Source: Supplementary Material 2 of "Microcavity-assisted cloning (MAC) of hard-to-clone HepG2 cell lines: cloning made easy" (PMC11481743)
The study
The authors seed HepG2 hepatoblastoma cells at low density into 24-well plates whose wells each contain 550 round-bottom, ultra-low-attachment microcavities. They incubate them for about 10 days, and test whether clones can be obtained this way, including from cells treated with CRISPR/Cas9 against GSTA1.

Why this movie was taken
It is an example of the manual transfer step, in which a standard 10 µL laboratory pipette is operated by hand under a cell culture microscope. It was filmed with an AxioCam MRc camera on an AXIO Vert.A1 light microscope. This is greyscale transmitted light, with no fluorescent marker, in a single panel. The large round dark-rimmed structures are microcavities; the granular cluster in the central one is a spheroid. Whether these cells were CRISPR-treated, the magnification, scale and frame interval are not stated.

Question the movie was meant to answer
What happens to a spheroid and its surroundings when a hand-held pipette is used on a single microcavity?

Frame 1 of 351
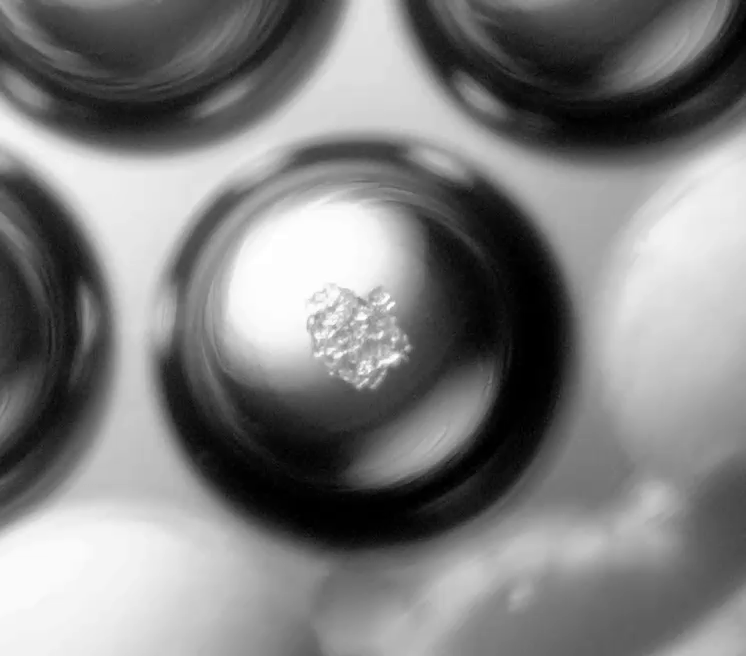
HepG2 cells, a hepatoblastoma line that normally spreads on plastic, are held here as a free cluster at the bottom of a round microcavity. An ultra-low-attachment surface denies integrins the adsorbed protein they would grip, so cells hold on to each other instead. In hepatocyte cultures generally, attachment shifts from integrins in monolayers to cadherins and matrix proteins in spheroids (PMC8149451), while the curved floor gathers a dividing cell's descendants at the lowest point. If a single cell founded the cluster, it is a clone, but this frame cannot show its ancestry.

The spheroid now rests undisturbed near the centre of its cavity. Individual cells still bulge at its surface, giving a knobbly, lobed outline with a notch on one side, so it looks like a loosely compacted aggregate rather than a smooth, tightly sealed sphere. No loose cells or debris are evident around it, and the visible parts of neighbouring cavities show no spheroid, though their centres are mostly out of view. A blurred, oblique structure beside the cavity has no bore or straight shaft that would mark it as a pipette tip, so it is probably part of the plate or material on it.

The manipulation will test two bonds against fluid flow: cell to surface, which should be weak, and cell to cell, which must hold if the colony is to leave intact without disturbing its neighbours.

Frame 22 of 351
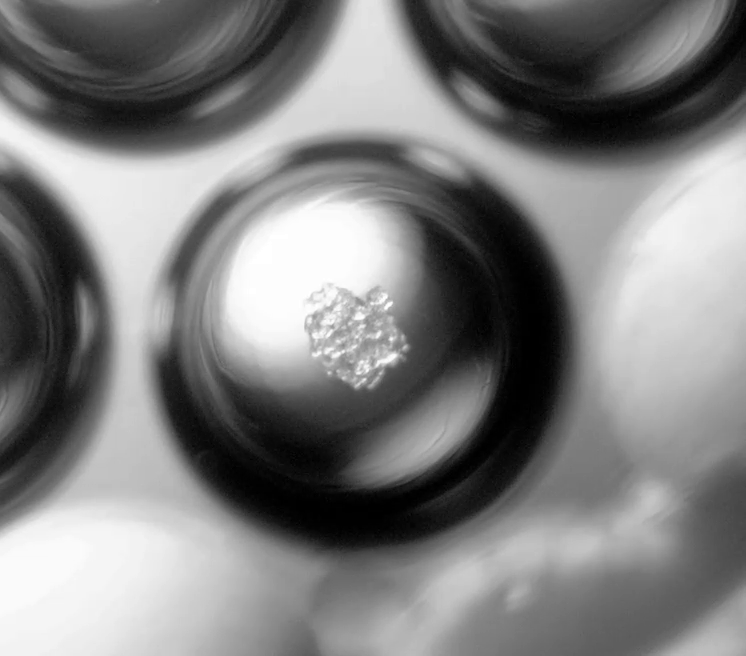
The spheroid is still at rest: it keeps its place on the cavity floor, and the same knobbly lobes and notch face the same way. The tiny shift it makes is shared by the cavity wall, so the plate or the view moved, not the cells. No cell has come loose, and no flow strong enough to roll or lift the cluster has reached it.

This stillness is a baseline, not proof of attachment. A cluster denser than medium will sit at the bottom of a curved well under gravity alone, so only applied flow can show whether it is stuck. Growth and compaction typically take hours to days, and probably contribute nothing visible here, although the frame interval is not given.

The blurred structure beside the cavity makes the same tiny shift as the wall, as a part of the plate would, so no pipette is recognisable yet.

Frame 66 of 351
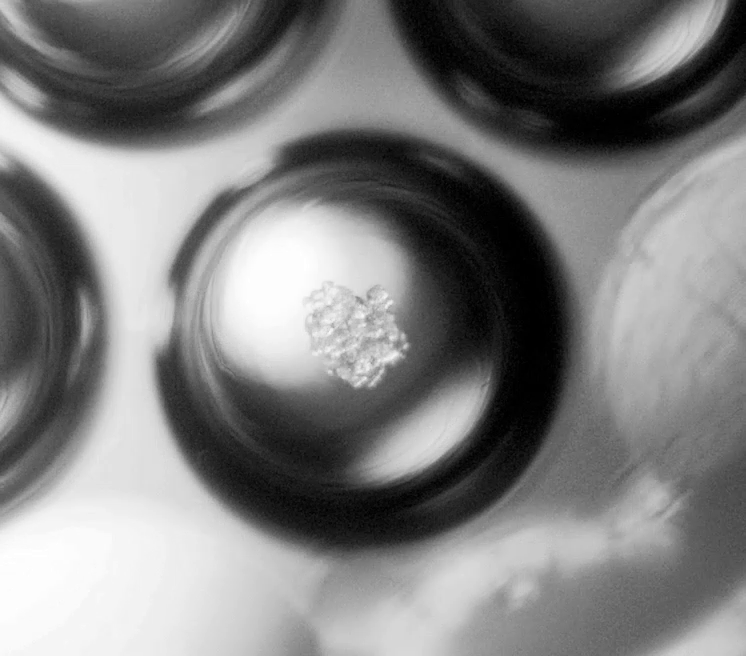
The spheroid is still undisturbed: its lobes, notch and position on the cavity floor are unchanged, and no cell has rolled or broken away. Medium movement at the cluster must still be too weak to overcome its weight and whatever slight adhesion it has.

The new event is above the cells. Late in the interval, light reaching the cavity changes direction, deepening the shadow on one side of the wall and flattening contrast within the spheroid. The pipette or the operator's hand has probably entered the light path, though a lamp or condenser adjustment would look similar. The paler, less sharply separated cells therefore reflect altered illumination, not compaction, swelling or death, since the cluster's outline has not changed.

The oblique structure beside the cavity stays fixed to the plate while the lighting shifts, which again fits a plate feature or damaged surface.

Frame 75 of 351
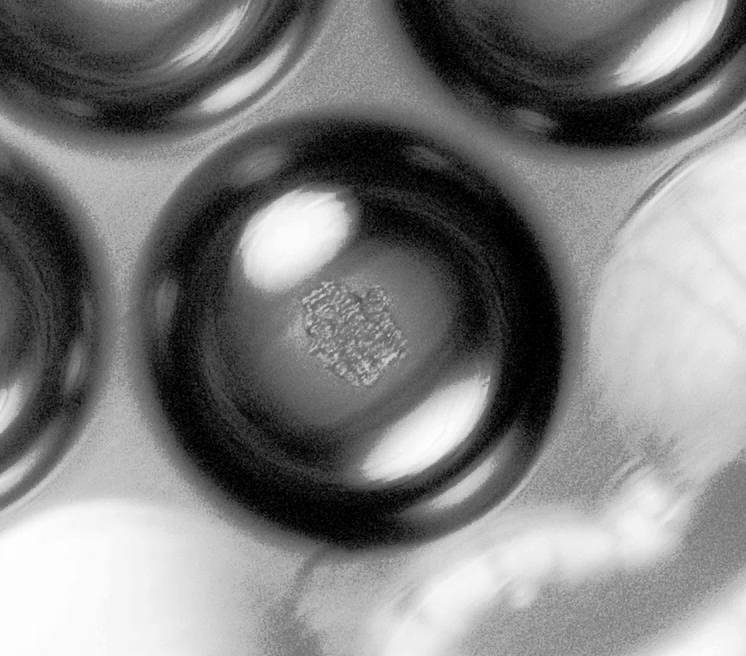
The spheroid still has not responded: its lobes and notch face the same way, it stays at the same place on the cavity floor, and no cell has separated. Any fluid movement made so far is too weak at the bottom of the well to roll it or lift it.

Something above the cells is moving, because their illumination swings back and forth before the brightest light withdraws from the spheroid. That irregularity makes a hand-held pipette blocking the light more likely than a single lamp adjustment, although no tip can be identified yet. The cells' change from bright, rounded bulges to a flat, ridged texture is therefore optical: light now reaches them from fewer directions, and the grainier image suggests the camera is compensating for dimness. Blebbing or loss of junctions would be expected to alter the cluster's margin, which stays intact. The bonds between cells and to the floor remain untested.

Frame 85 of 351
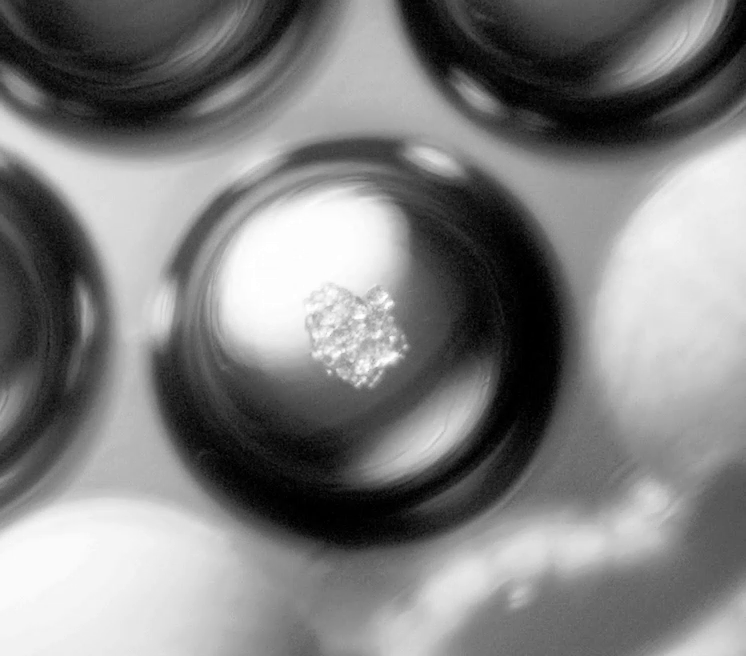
The spheroid has still not moved or changed shape: its lobes and notch face the same way, it occupies the same spot on the cavity floor, and no cell has come loose.

What this interval adds is a test of the earlier reading. As light returns to the cavity, the cells regain their bright, rounded bulges almost at once, dim briefly, then brighten again, all within an unchanged margin. Cells that had lost junctions, blebbed or died would not recover their former contours in step with the lamp, so the flat, ridged texture was indeed optical. The rounded surface cells show that compaction remains incomplete, but bright contours alone do not prove viability.

The object shading the cells is probably still the pipette or hand shifting above the plate, now blocking less light. No tip is recognisable in the cavity, and no flow strong enough to displace the cluster has reached it.

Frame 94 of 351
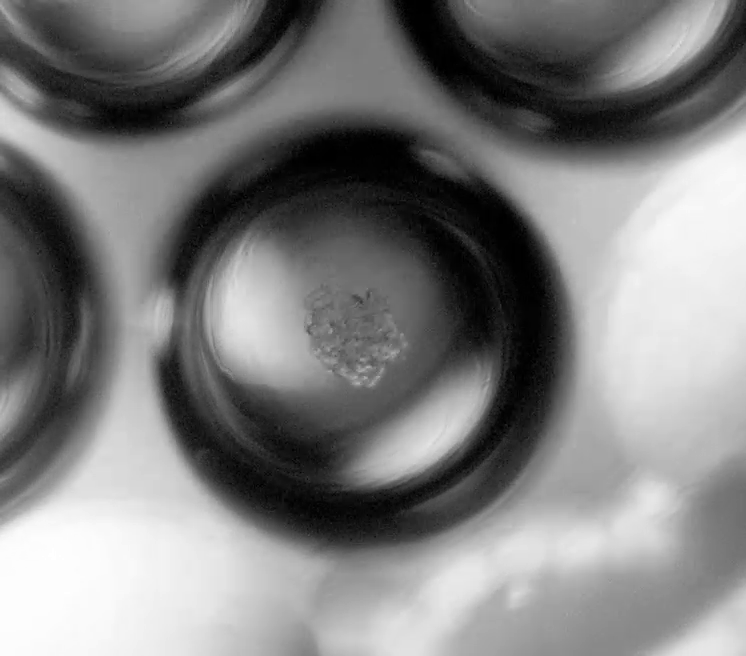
The spheroid still sits undisturbed on the cavity floor, with lobes, notch and margin unchanged and no cell shed, so its cohesion and its hold on the floor remain untested.

Above it, the shading returns in a more orderly way. A shadow with a definite edge advances from the notch side of the cavity, withdraws, then comes back and crosses the cluster quickly. Cells around the notch turn flat and ridged while those at the opposite margin keep some bright, rounded contours. Dying or compacting cells would not change along such a front within an unchanged outline, so this is again the light path.

A moving edge fits a solid object, probably the pipette being aimed over this cavity, better than a lamp change, although the curved wall and liquid surface can bend light and distort its true direction. Neighbouring cavities are shaded much less, which suggests the approach is becoming local. Any medium it stirs is still too gentle at the floor to roll or lift the cells.

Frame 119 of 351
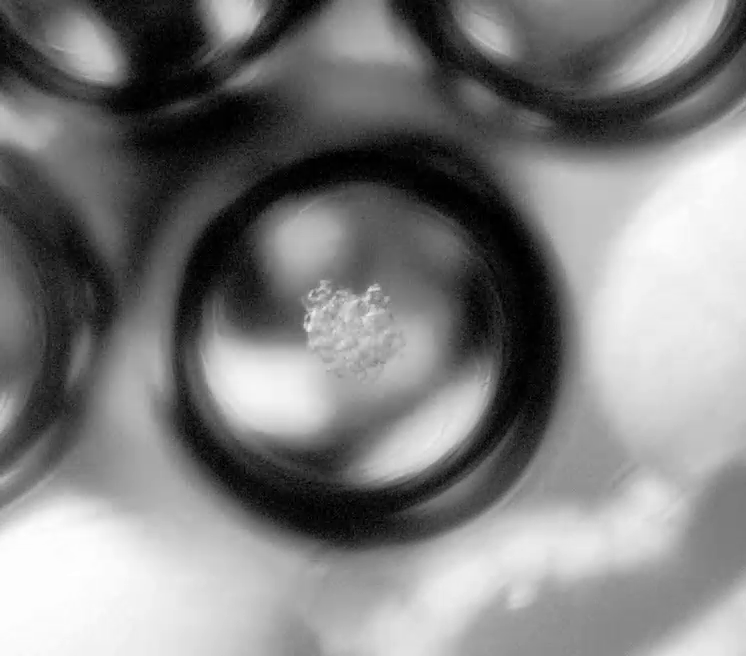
The spheroid remains intact on the cavity floor while the instrument apparently closes in on it. Its two lobes and notch keep their orientation, and no cell is shed. The cells alternate between bright, rounded relief and flat texture several times within the same margin, which again reflects the light reaching them rather than a change in their junctions. Any slight displacement is too small to separate from the change in illumination angle.

A blurred dark patch now appears over the ridges on the notch side, first between the cavities beyond the notch, then in the gap toward an adjacent neighbour. It is darker and more confined than the earlier shading, so it is probably the pipette tip, or its shadow, being aimed by hand above the focal plane. Lighting inside nearby cavities changes too, so the approach is less local than I suggested before. Whatever medium the tip stirs there is still not enough to roll or lift the cluster, and its adhesion and cohesion remain untested by suction.

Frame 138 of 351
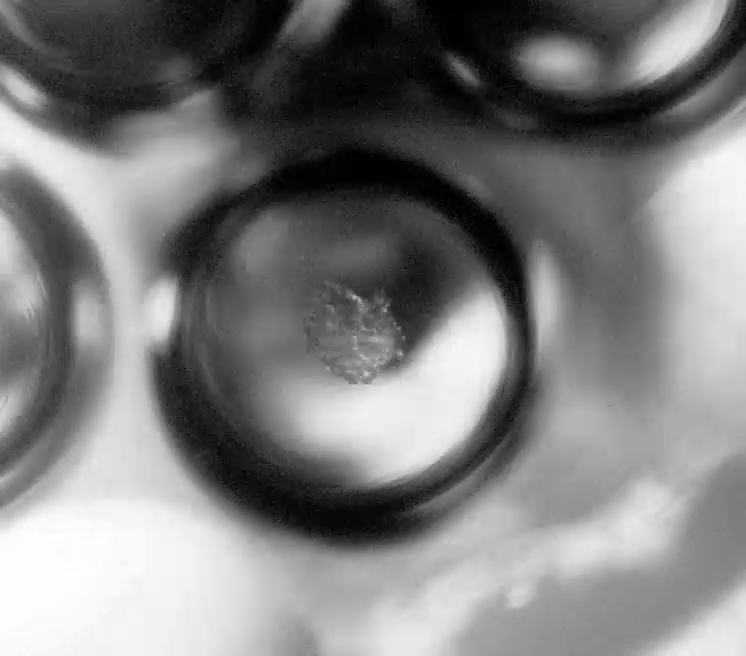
The spheroid still rests on the cavity floor while the instrument is apparently re-aimed above it. Both lobes keep their places, no cell is shed, and any displacement is too small to separate from the changing light, so fluid stirred by the hand has not overcome the cluster's weight or any weak adhesion.

The dark patch swings to and fro over the ridge toward an adjacent cavity. When it briefly moves to the ridges beyond the notch, a distinct pale disc in a partial dark rim stands out on that side of the spheroid's own cavity. Light passing through a tip's bore could give this, but so could the curved well focusing partly blocked light. The light then holds nearly still for a few frames, as if the hand paused, before the patch abruptly leaves the gap, which brightens, and shading settles beyond the notch and over part of the cavity. The patch is broad and has no sharp outline, so it is more likely a shadow or out-of-focus shaft than the tip opening itself.

The cells end up dim and finely speckled, with a more jagged-looking margin. Because similar texture has reversed with the light before, this is probably optical rather than blebbing or junction loss, and suction has yet to test the cluster.

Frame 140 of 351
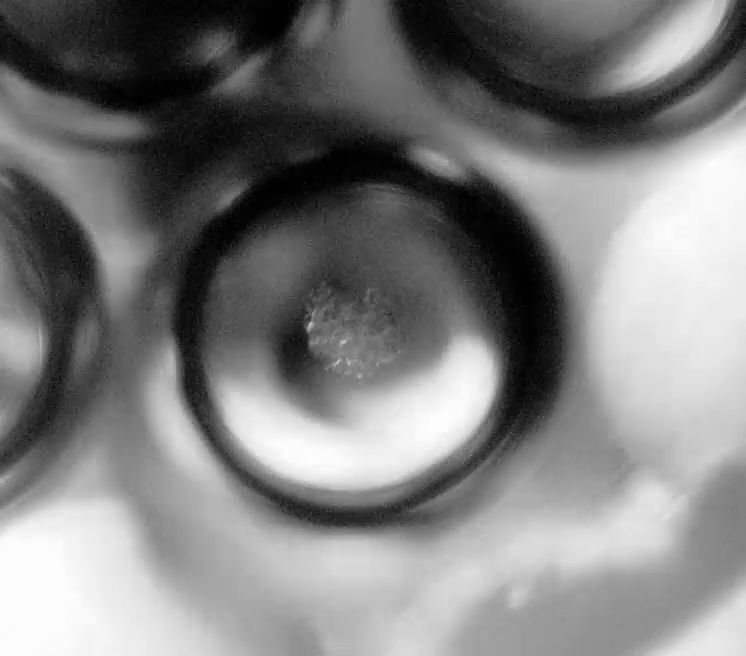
The spheroid is still sitting on the cavity floor, but the instrument now appears to pass directly over it. A dark patch with a rounded end briefly encloses the cells, then breaks up to leave a smaller shadow along one flank. This is the best sign yet of the pipette end lined up with this colony, although the curved well could be shaping the shadow of the shaft, and no tip opening is in focus.

The cluster neither shifts nor turns beneath it, and no cell is shed. Any flow made by the moving tip is therefore still too weak to overcome the cluster's weight and any slight adhesion, and there is no sign of suction yet. The spiky margin seen just before has already softened, with the notch still in place, which supports an optical cause over blebbing. The bright glints move from one flank to another as the light direction changes, so the cells' junctions have given no sign of loosening.

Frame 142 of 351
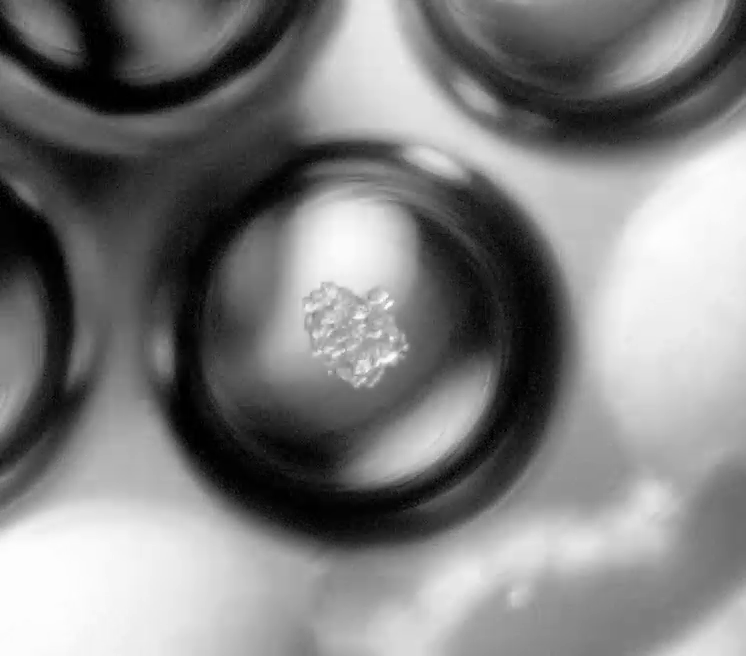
The spheroid is still unmoved and whole on the cavity floor, even though the light reaching it is rearranged completely within two frames. The cells first fade to flat ridges, then regain the sharpest relief seen in several notes: both lobes and the notch are distinct, with rounded cells standing out on the lobe beside it. The cluster looks slightly larger because its far margin, lost in shade before, is visible again; swelling or spreading would not be expected this fast. The recovery again argues that the surface junctions are holding.

The rounded dark patch gives way to separate bright areas and then a broad bright band by the notch, while neighbouring cavities change too and one shows a similar oblique streak. Each curved well is probably acting as a small lens for the partly blocked light, so that patch was weaker evidence for the pipette end over this colony than I suggested. The tip may have touched the medium and bent its surface, but no flow has lifted or rolled the cells.

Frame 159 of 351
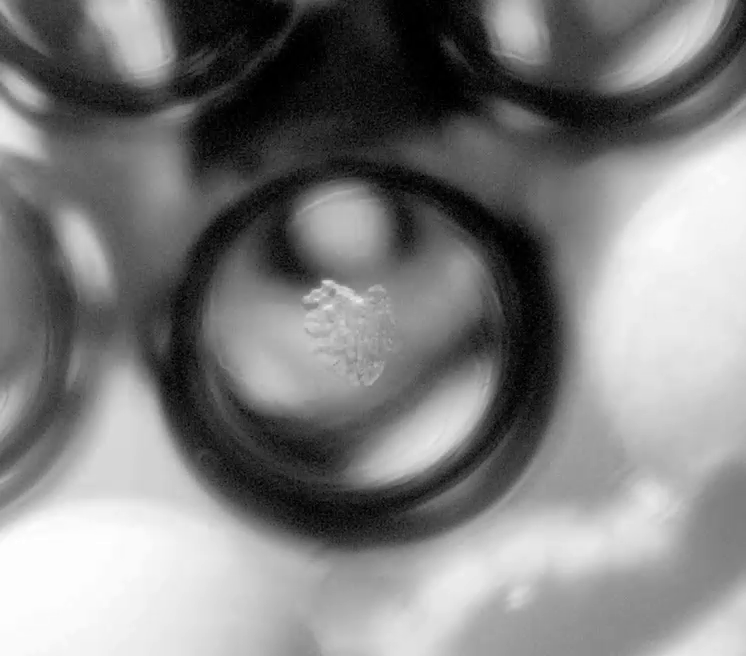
The spheroid is still resting on the cavity floor while a hollow-looking object, probably the pipette tip, is brought over the notch side of its cavity. The cells first stay in strong relief as bright light sweeps back over them, with a faint pale spot coming and going beside the notch. The spot then enlarges, dims and shifts, and ends as a distinct bright disc partly enclosed by a dark rim. Light passing through the bore of a tip, with the plastic wall blocking or bending the rest, would give this pattern. Almost the same disc showed briefly when the dark patch lay over these ridges before, so it goes with a particular placing of the instrument, but the cavity's lensing means its position over the cells cannot be trusted.

The cluster keeps its lobes, notch and lower end in place, and no cell is shed, so neither contact nor effective suction has reached it. Its surface cells go from strong relief to faint texture, then partly regain highlights near the notch. The flank away from those highlights now looks trimmed, probably because its edge cells have lost contrast rather than detached or compacted.

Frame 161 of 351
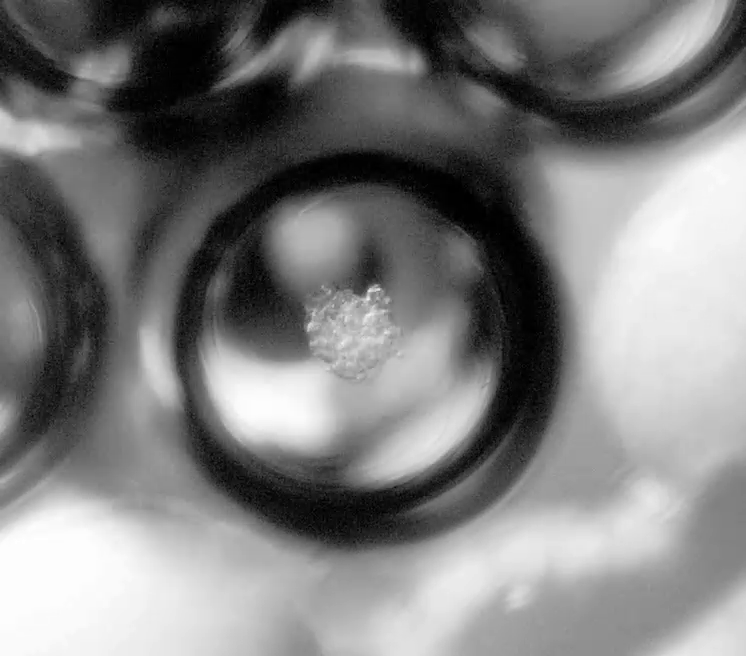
The spheroid is still whole on the cavity floor, and its near-disappearance and return within two frames confirm that light alone is altering its apparent shape. The half away from the brighter lobe first fades almost into the background. The whole cluster then reappears, with fine granular relief, a distinct lobe beside the notch and a rounder lower margin. The flank that looked trimmed is filled in again, so its edge cells had only lost contrast. Cells could not plausibly leave and rejoin, or compact and relax, that quickly. The notch still faces the same way, so the rounder outline does not require the cluster to have rolled.

The pale disc slides sideways and blurs as its dark rim opens, while bright streaks break up the shade over the ridges beyond the notch. The tip has probably shifted, perhaps disturbing the liquid surface, but I see no contact, and any flow remains too weak to move the cells visibly.

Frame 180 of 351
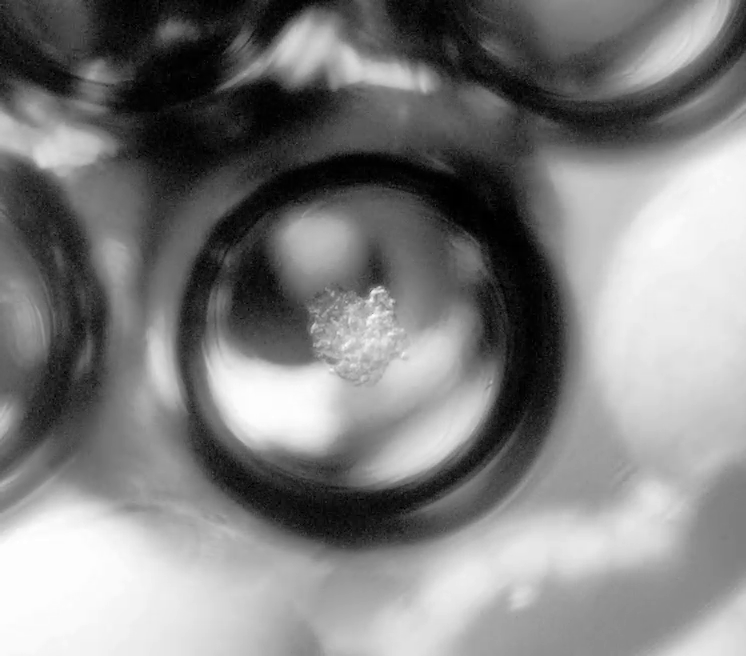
The spheroid stays at rest on the cavity floor, now under an instrument that is apparently being held nearly still. Both lobes, the notch and a tiny bulge on one flank keep their places, and no cell is shed. The small shift of the cluster is largely shared with the cavity wall, so the plate or view moved rather than the cells. With the light steadier, the unchanged margin is a cleaner sign than before that the cells' junctions are holding and that no effective suction has reached them.

The pale disc also keeps its place beside the notch, while bright patches slowly grow over the ridges and in the gap toward an adjacent cavity. That fits a hand pausing or making fine adjustments before aspiration, but a steady disc could equally be the well's image of a tip higher up. Neither the cluster's hold on the floor nor its cohesion under strong flow has been tested yet.

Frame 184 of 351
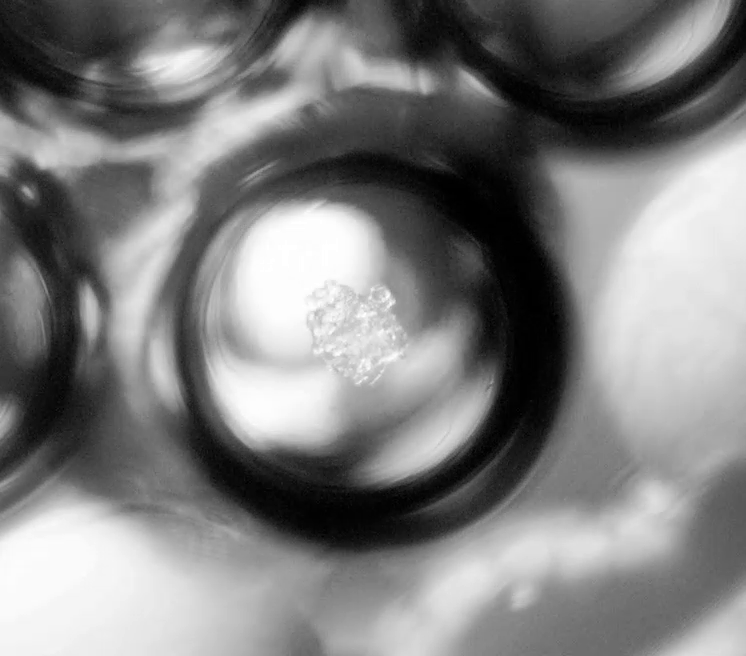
The spheroid stays on the cavity floor through an abrupt change above it, so no effective suction has reached the cells. The pale disc beside the notch fades away within two frames and leaves a dark crescent. In the next frame a much larger bright area fills that side of the cavity, and the ridges toward two neighbours brighten too. The instrument has probably shifted and stopped blocking that light, or its contact with the medium has bent the liquid surface differently. Because the bright area looks like light shaped by the well, the smaller disc is weaker evidence for a tip bore than I suggested.

Lit from the notch side, the cells stand out individually: the notch is sharper, and one cell on the lobe beside it shows a rounded outline. The flank away from that lobe looks uneven, but both lobes keep their places and no cell has drifted off, so changed contrast is likelier than loosened junctions. Cohesion under strong flow remains untested.

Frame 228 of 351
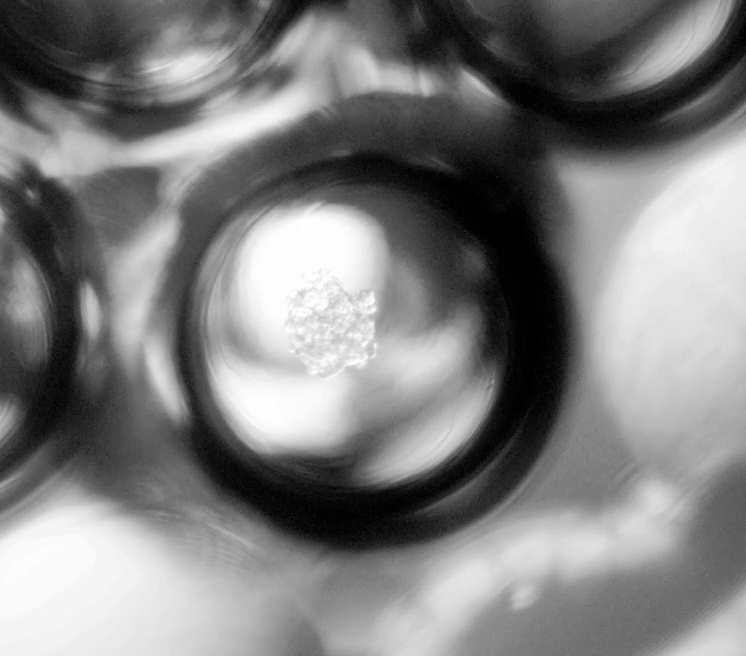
The spheroid has moved within its cavity for the first time, showing that it is not firmly anchored to the floor. It stays put at first, then drifts steadily away from the small lobe beside the notch while the cavity wall holds still. Both lobes, the notch and the lower end turn together by a modest angle, so the cluster is rotating as one body. Its apparent rounding probably combines this turn, perhaps a slight roll, with changed contrast, rather than compaction.

The slow drift suggests weak medium flow, probably from a tip in the liquid or from gentle suction beginning, although tilt or settling after a disturbance could also contribute. On a curved floor, gravity should pull a displaced cluster back, so continued drift favours a sustained push. No cell is shed: the ultra-low-attachment surface yields before the cell-cell bonds do. That is cohesion under mild flow only; strong aspiration remains untested, and no tip is recognisable.

